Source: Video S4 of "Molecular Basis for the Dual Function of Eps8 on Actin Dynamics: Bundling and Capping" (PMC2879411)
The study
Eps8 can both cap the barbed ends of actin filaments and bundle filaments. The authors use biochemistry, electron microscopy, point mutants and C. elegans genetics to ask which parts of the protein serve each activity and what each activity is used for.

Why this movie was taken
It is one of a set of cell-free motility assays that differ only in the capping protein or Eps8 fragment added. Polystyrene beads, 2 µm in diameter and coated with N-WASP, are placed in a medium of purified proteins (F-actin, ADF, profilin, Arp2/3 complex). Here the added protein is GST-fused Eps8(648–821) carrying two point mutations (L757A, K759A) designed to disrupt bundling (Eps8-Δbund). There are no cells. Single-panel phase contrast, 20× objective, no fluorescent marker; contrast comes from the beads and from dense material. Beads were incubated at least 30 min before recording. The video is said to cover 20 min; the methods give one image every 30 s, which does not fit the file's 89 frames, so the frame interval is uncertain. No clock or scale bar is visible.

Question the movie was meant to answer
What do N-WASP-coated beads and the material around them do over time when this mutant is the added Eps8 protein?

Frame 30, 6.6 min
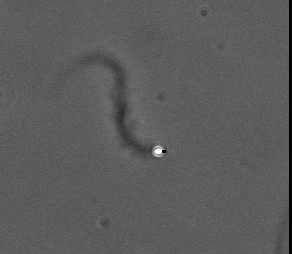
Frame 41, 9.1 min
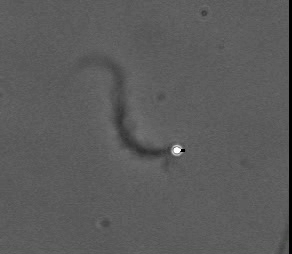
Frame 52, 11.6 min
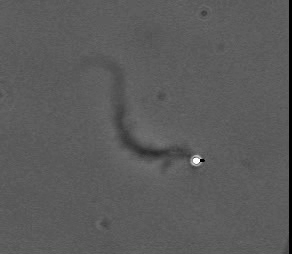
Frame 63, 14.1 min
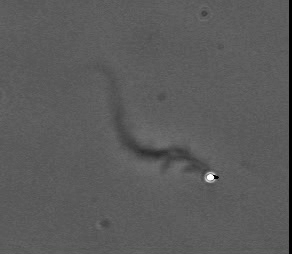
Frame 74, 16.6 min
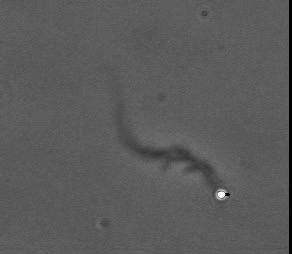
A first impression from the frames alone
Each flank tuft is accompanied by a two-phase steering event: the bead eases away from the tuft while beside it, then turns toward the tuft's side once it is left behind. Seen: both tufts first appear beside the bead, at a steep angle to its travel, before being left on the comet flank. While the first is alongside (about 8.0-9.5 min) the bead drifts slightly to the opposite side, and after about 9.5 min it veers toward the tuft side. While the second emerges (about 11.4-12.5 min) the heading flattens away from it, then steepens toward it through 14.8 min. Inference: a patch of N-WASP/Arp2/3 activity on the bead's flank may build a small second comet that pushes sideways and, when it detaches, leaves that side with less pushing network. This would refine the notes' idea that shedding only permits a turn. Only two events are clear and the first deflection is close to measurement error. The last turn has no tuft, so tufts are not required for turning.

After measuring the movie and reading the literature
Bead swerves around one actin side tuft
A bead pushed by an actin tail swung away from one side tuft as it formed and then turned back toward it, but a second tuft showed the first swing only weakly and a clump in another movie failed a fixed test, so a general steering rule is not shown.

The first reader proposed that each flank tuft steers the bead: away while the tuft is alongside, then toward it once left behind. The needed tests came out mixed to negative. With fixed windows around tuft emergence, 1 of the 2 named tufts shows both phases; the second fails the away phase in all four smoothings. An automatic search found one tuft in this movie, which passes, and one clump in the wild-type Eps8 movie, which fails; it missed the second tuft, so it is not sensitive. Flank darkness does not lead turning: turning leads darkness, no toward-turn follows it, and a tuft-free gelsolin comet gives an equally strong correlation.

What is seen is one striking event. A bead coated with N-WASP, which activates the branching nucleator Arp2/3, is pushed by actin. Nothing dark is visible at the first tuft's site before frame 34; by frame 38 its darkness has levelled off, and its tip has moved outward. Its ridge starts near the bead's front and slides rearward, suggesting material made at the bead. No actin label proves this. The heading swings about 20 degrees away, then about 50 toward the tuft, whatever tracking threshold is used. Within this trajectory that is unusual (shift p at most 0.014).

The reader's timing needs correction. The bead turns back while the tuft is still beside it. The away swing starts two to four frames before the tuft is visible and extends an older left turn. A tuft that pushes cannot be separated from a network shift that both turns the bead and leaves a tuft.

The second tuft shows about 10 degrees away only in a window chosen afterwards. An earlier tuft on the opposite flank fits in mirror image with short smoothing but not long, and abuts a recording jump. The wild-type clump fits only by eye. Strong turns occur without tufts.

Figure 7 shows the first tuft at 10 minutes without comment that I found. Beads escaping an actin cloud in a new direction, and repeated shell rupture or detachment, are known. What remains new is one signed event around one tuft.

I judge a link between tufts and turning at about 0.35 and a pushing tuft at 0.15. Many tufted beads with labelled actin and faster imaging would decide whether a patch precedes the turn.

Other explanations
1. Coincidence of ordinary heading fluctuations with few tufts (about 0.40). For: 1 of 2 tufts passes, WT clump fails; 5-14% of random frame/sign choices pass; similar turns without tufts. Against: tuft 1 is unusual for its own trajectory (shift p at most 0.014).
2. The turn comes first and leaves or exposes the tuft (about 0.25; this is one form of a link, so it overlaps the 0.35 above). For: turning leads darkness; left rotation predates tuft 1. Against: the tuft ridge starts near the front, not at the tail edge.
3. Floating debris struck by the bead (under 0.05). For: particles drift through the supplied frames. Against: nothing dark at the site before f34, outward growth, then a fixed place.
4. Tracking artefact from halo, black readout block or tuft darkness (under 0.05). Against: thresholds 120-240 agree within about 1-2 deg. The choice of smoothing does matter for tuft 2 and the early tuft.

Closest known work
Nearest: PMC3486854 (opened). Beads sometimes stop, are surrounded by an actin cloud and break out in a new direction; curvature is attributed to random network fluctuations. Same: local actin build-up linked to turning. Differs: full stop and cloud, no one-sided tuft or signed away-then-toward turn. Left as new: one signed event around one tuft.
PMC2738636 (opened): repeated shell formation and rupture, pulsatile motion with fairly constant direction. Same: build-up and rupture. Differs: no flank-tuft steering found.
PMC3281059 (opened): shells detach and secondary shells form at low magnesium. Differs: no heading analysis found.
PMC2699634, PMC532387: search results only, not opened.
Eight abstract searches do not establish absence.

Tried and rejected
My first draft called the effect shared by four events; fixed windows and automatic detection do not support that count. My earlier p values of 0.07-0.12 for a both-phase criterion were misdescribed: the observed minimum was negative, so tuft 2 failed the criterion. Cross-correlation: main r -0.53 at -4 frames (shift-null 95% level of |r| 0.41), near zero at positive lags; WT about -0.2 and H1-H2 about 0, both below null; gelsolin -0.65 without tufts. The automatic detector also fired once in gelsolin (14 away, then 12 further away) and in H1-H2 on noise-level peaks. Speed dips before tufts: clearest before tuft 1, frame timing uncertain, not claimed. WT front clump f48-62: bead focus changes there, not counted. WT edge specks drift up to about 1.8 px in x over the movie, small over the event. Debris and threshold artefacts rejected.

